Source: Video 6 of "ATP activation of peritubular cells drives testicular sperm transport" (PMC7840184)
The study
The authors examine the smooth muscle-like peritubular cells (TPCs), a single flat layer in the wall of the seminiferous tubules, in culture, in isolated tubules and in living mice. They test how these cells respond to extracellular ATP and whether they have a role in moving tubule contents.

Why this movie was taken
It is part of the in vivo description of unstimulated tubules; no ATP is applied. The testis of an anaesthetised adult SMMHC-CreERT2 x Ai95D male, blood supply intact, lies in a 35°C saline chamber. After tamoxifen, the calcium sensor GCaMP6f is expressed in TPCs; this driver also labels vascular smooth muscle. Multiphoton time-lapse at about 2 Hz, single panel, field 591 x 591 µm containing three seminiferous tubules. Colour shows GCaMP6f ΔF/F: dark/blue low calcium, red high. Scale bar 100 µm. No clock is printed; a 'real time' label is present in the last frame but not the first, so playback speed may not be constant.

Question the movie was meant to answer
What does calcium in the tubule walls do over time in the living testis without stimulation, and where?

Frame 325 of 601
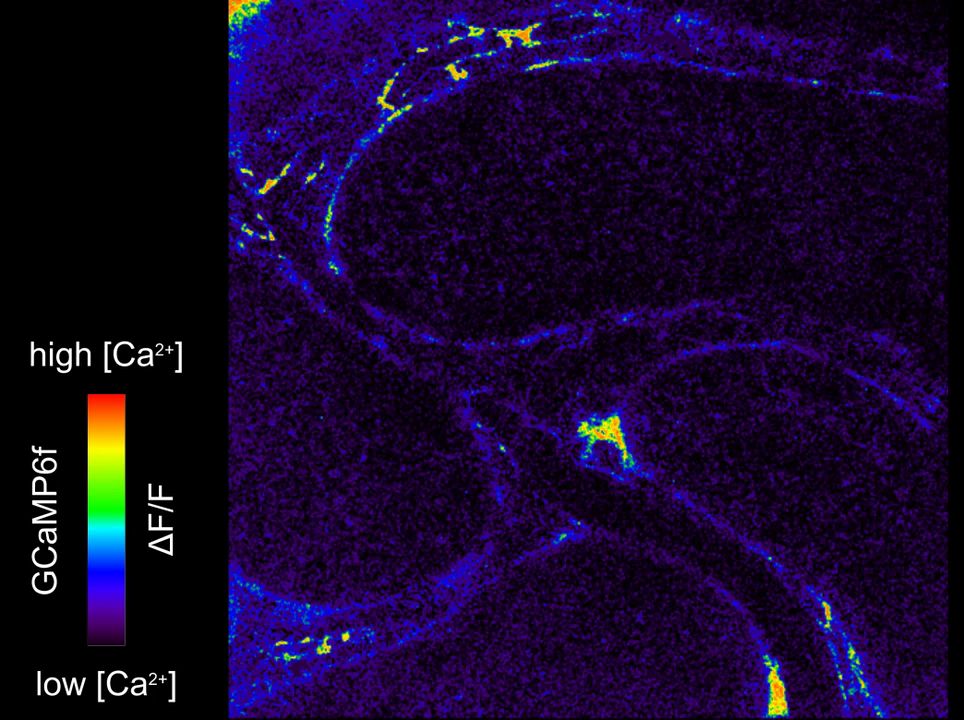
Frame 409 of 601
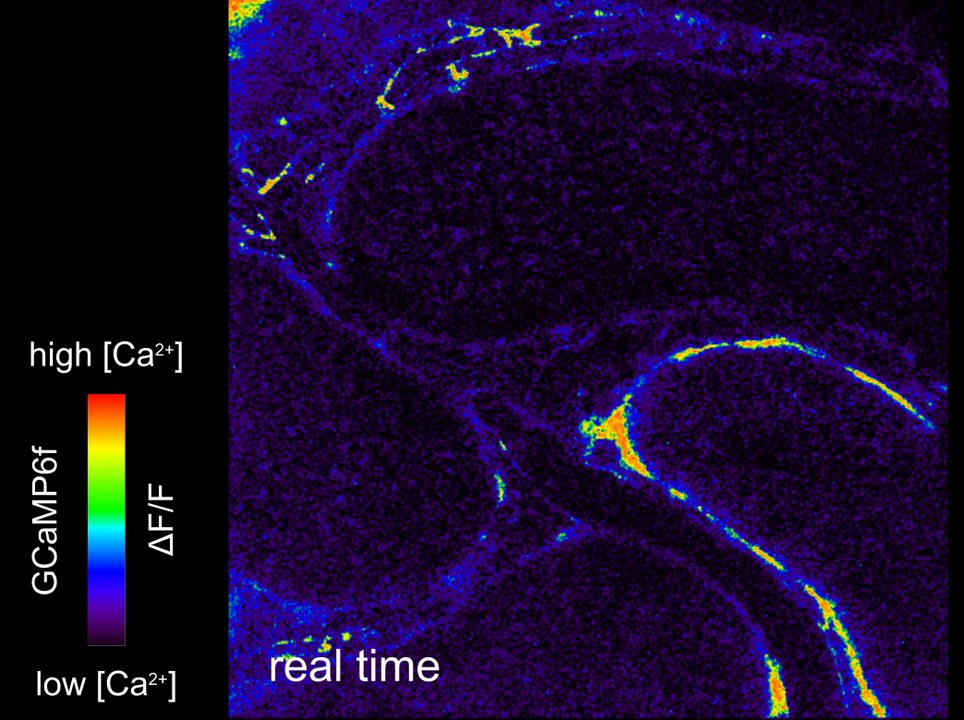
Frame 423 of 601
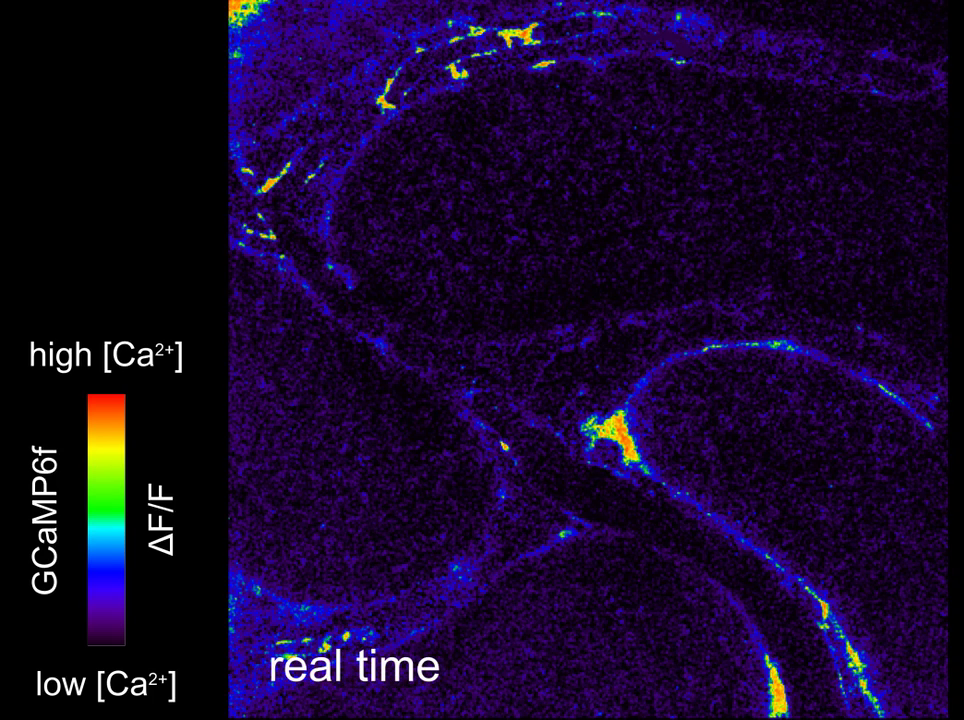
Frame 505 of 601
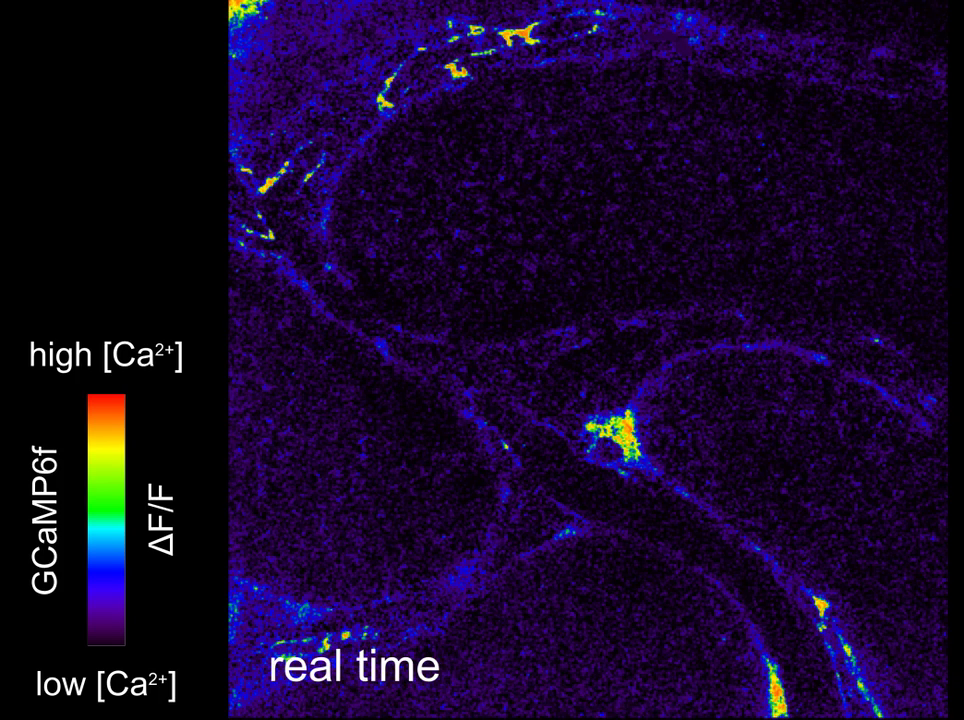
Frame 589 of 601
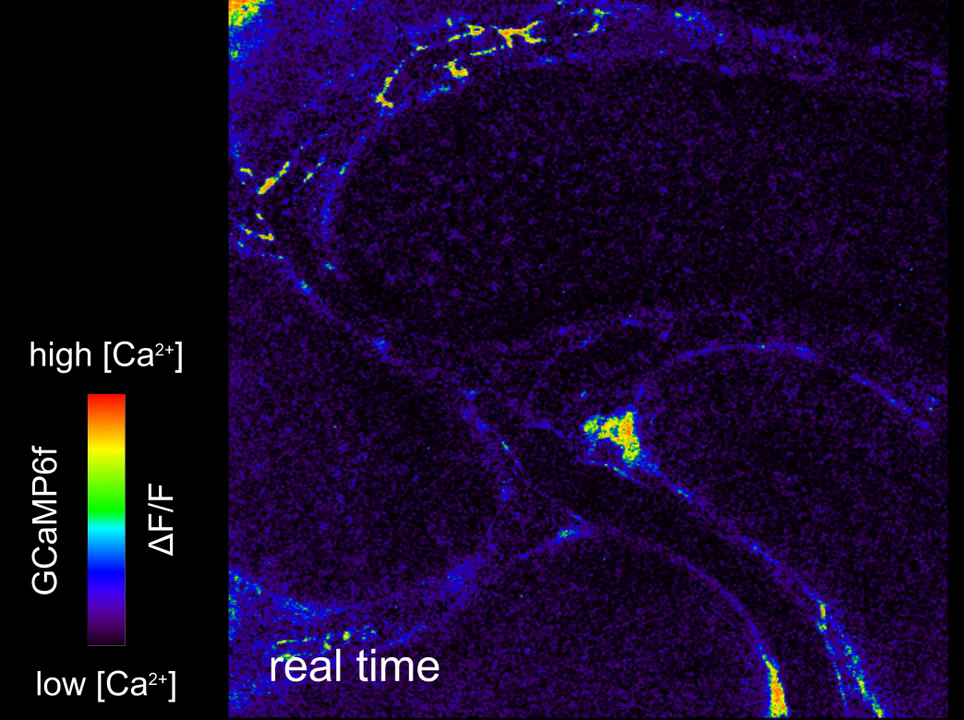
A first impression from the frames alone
Three shared events recruit progressively less of the wall: about 90%, then half, then a quarter. Seen: coordinated rises at 409, 451 and 547, about 1.5 s and then 3.4 s apart at the stated rate. At 547-560 separate bright stretches of about 15-25 µm appear together over the top, on the side facing tubule 4 and near the scale bar, with dim wall between them. Inference: the last group may be a weak network event rather than unrelated local flashes, so the wall may have graded recruitment or a damped after-oscillation, with refractory cells or partly emptied stores. Three events cannot establish a rhythm.

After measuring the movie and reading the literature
A patchy calcium echo after the main pulse
In one testis tubule, about five seconds after a calcium pulse swept its whole wall, five or six separate patches of that wall lit up again together in a single image, more than the wall's scattered flashing would usually give, but this was seen once and three peaks in one short clip cannot show shrinking recruitment.

First, the limits: this is one tubule, one movie and one partial event. Whether event size follows the preceding interval cannot be tested here.

Peritubular cells form a thin contractile sleeve around each seminiferous tubule. The reader saw three shared calcium events in tubule 3, each recruiting less wall, and suggested graded recruitment, refractoriness or emptied stores.

The active clip has only 20 distinct images, each held about 14 frames; Video 8's hold times support about two images per second. I straightened the wall and measured it image by image. At 409 nearly the whole wall rises. The average then runs 0.31, 0.35, 0.50, 0.12 and reaches zero at 479. Frame 451 is therefore a re-rise on an unfinished event, sharp in 4 of 19 bins. The reader's percentages are right in order but depend on threshold.

Frame 547 starts from a nearly quiet wall. Six larger patches and three small ones light for one image and vanish. Isolated one-image flashes are ordinary on all four tubules, but 14 other quiet images have 0-3 patches on tubule 3 against seven here by the same count. Time shuffles give p of 1.5e-4 or less and the corrected Poisson figure is about 0.003. Strictness matters: the sixth large patch lies in a bright, variable corner, and five clean patches give only about 0.09 by the same rate. Neighbouring bins are also not independent. Outlined walls of tubules 1, 2 and 4 have no patch above threshold, though tubule 4 rises slightly. The wall's peak moves 0-2 px around 547, but one centroid moves 2.8 px, so focus is not excluded.

The mechanism is untested and the suggestions fare poorly. Three of six patches reach about their 409 level and three are lower, which gives no clear support for emptied stores. Patches at 547 are not those that missed 451. The paper's trace shows a second large spike about 30 s later, at roughly 70% by eye, so events do not simply dwindle. Plotted durations start near 3 s, longer than this event, so the clock keeps some doubt.

The paper shows the full event and averaged trace, not the patches. The 2026 follow-up finds TPC transients mostly uncorrelated after cutting 40 frames around movements; a partial event seconds after a full one falls in that gap. Incomplete waves are known elsewhere.

Verdict: more likely than not a real partial echo, seen once; a modest new case of a known kind.

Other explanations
(1) Chance cluster of ordinary uncoordinated flashes (~25%). For: flashes occur on the walls of tubules 1, 2, 3 and 4; the follow-up paper finds TPC transients mostly uncorrelated; strict counts of five patches give only about 0.09 after correction. Against: shuffle and seven-patch Poisson tests. A higher flash rate after a full event would make chance easier; untested.

(2) Wall moving into the focal plane (~15%). For: wall and neighbouring tissue shift by up to ~5 px from 423 and stay shifted; one centroid moved 2.8 px at 547; tubule 4 brightened slightly. Against: peak positions at 533, 547 and 561 differ by 0-2 px, and dim wall lies between bright patches. No separate structural channel is in the movie, so focus cannot be excluded.

(3) Graded or damped oscillator with refractoriness or emptied stores (<=10%).

(4) Clip is subsampled, so the intervals are wrong (~15%, compatible with the others). For: the event lasts about 1.5-2 s including its tail, while Fig. 7-supp 2C starts near 3 s; in Fig. 7B movement peaks ~7.5 s after calcium (by eye), yet much displacement in the movie occurs within ~2 s. Against: hold times of Videos 6 and 8 agree with ~2 Hz.

(5) Encoding artefact: rejected; all 20 images differ.

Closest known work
Nearest: PMC13399359 (PLoS Biol 2026; opened, passages). Same: brief local TPC transients in vivo outside contractions, mostly uncorrelated within and between tubules (Fig. 7C text and legend); suggested to sustain wall tone. Differs: contraction-linked signals excluded and 40 frames cut on either side of movement. Left as new: a possible partial co-activation within seconds of a full event, in 1 tubule, once.

PMC7840184 (source; opened). Same recording; full event and later second spike; no per-patch analysis.

PMC9614935 (mouse renal pelvis; opened). Some spontaneous smooth-muscle waves stop before the far end. Differs: organ; distance-limited waves, not scattered patches.

PMC6169741 (rat mesenteric artery; opened). Synchronous waves become asynchronous spikes of limited spread when gap junctions are blocked. Differs: drug-induced, ex vivo.

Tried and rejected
Duplicate-image artefact: 20 distinct images. Background change at 547: none. Refractory complement: no negative correlation. Store depletion: three of six patches near or above their 409 level, three lower, so neither shown nor fully excluded. 547 as the second spike of Fig. 7B: unlikely (0.32 at 5 s against ~0.7 at ~30 s). Focus change: weakened, not excluded. Some registrations are affected by calcium changing a region's appearance. Scale-bar detection failed in a check and was redone in a check. Not run: strict-patch shuffle without the lower-right region; partial events in Videos 5, 7, 8 were not quantified.

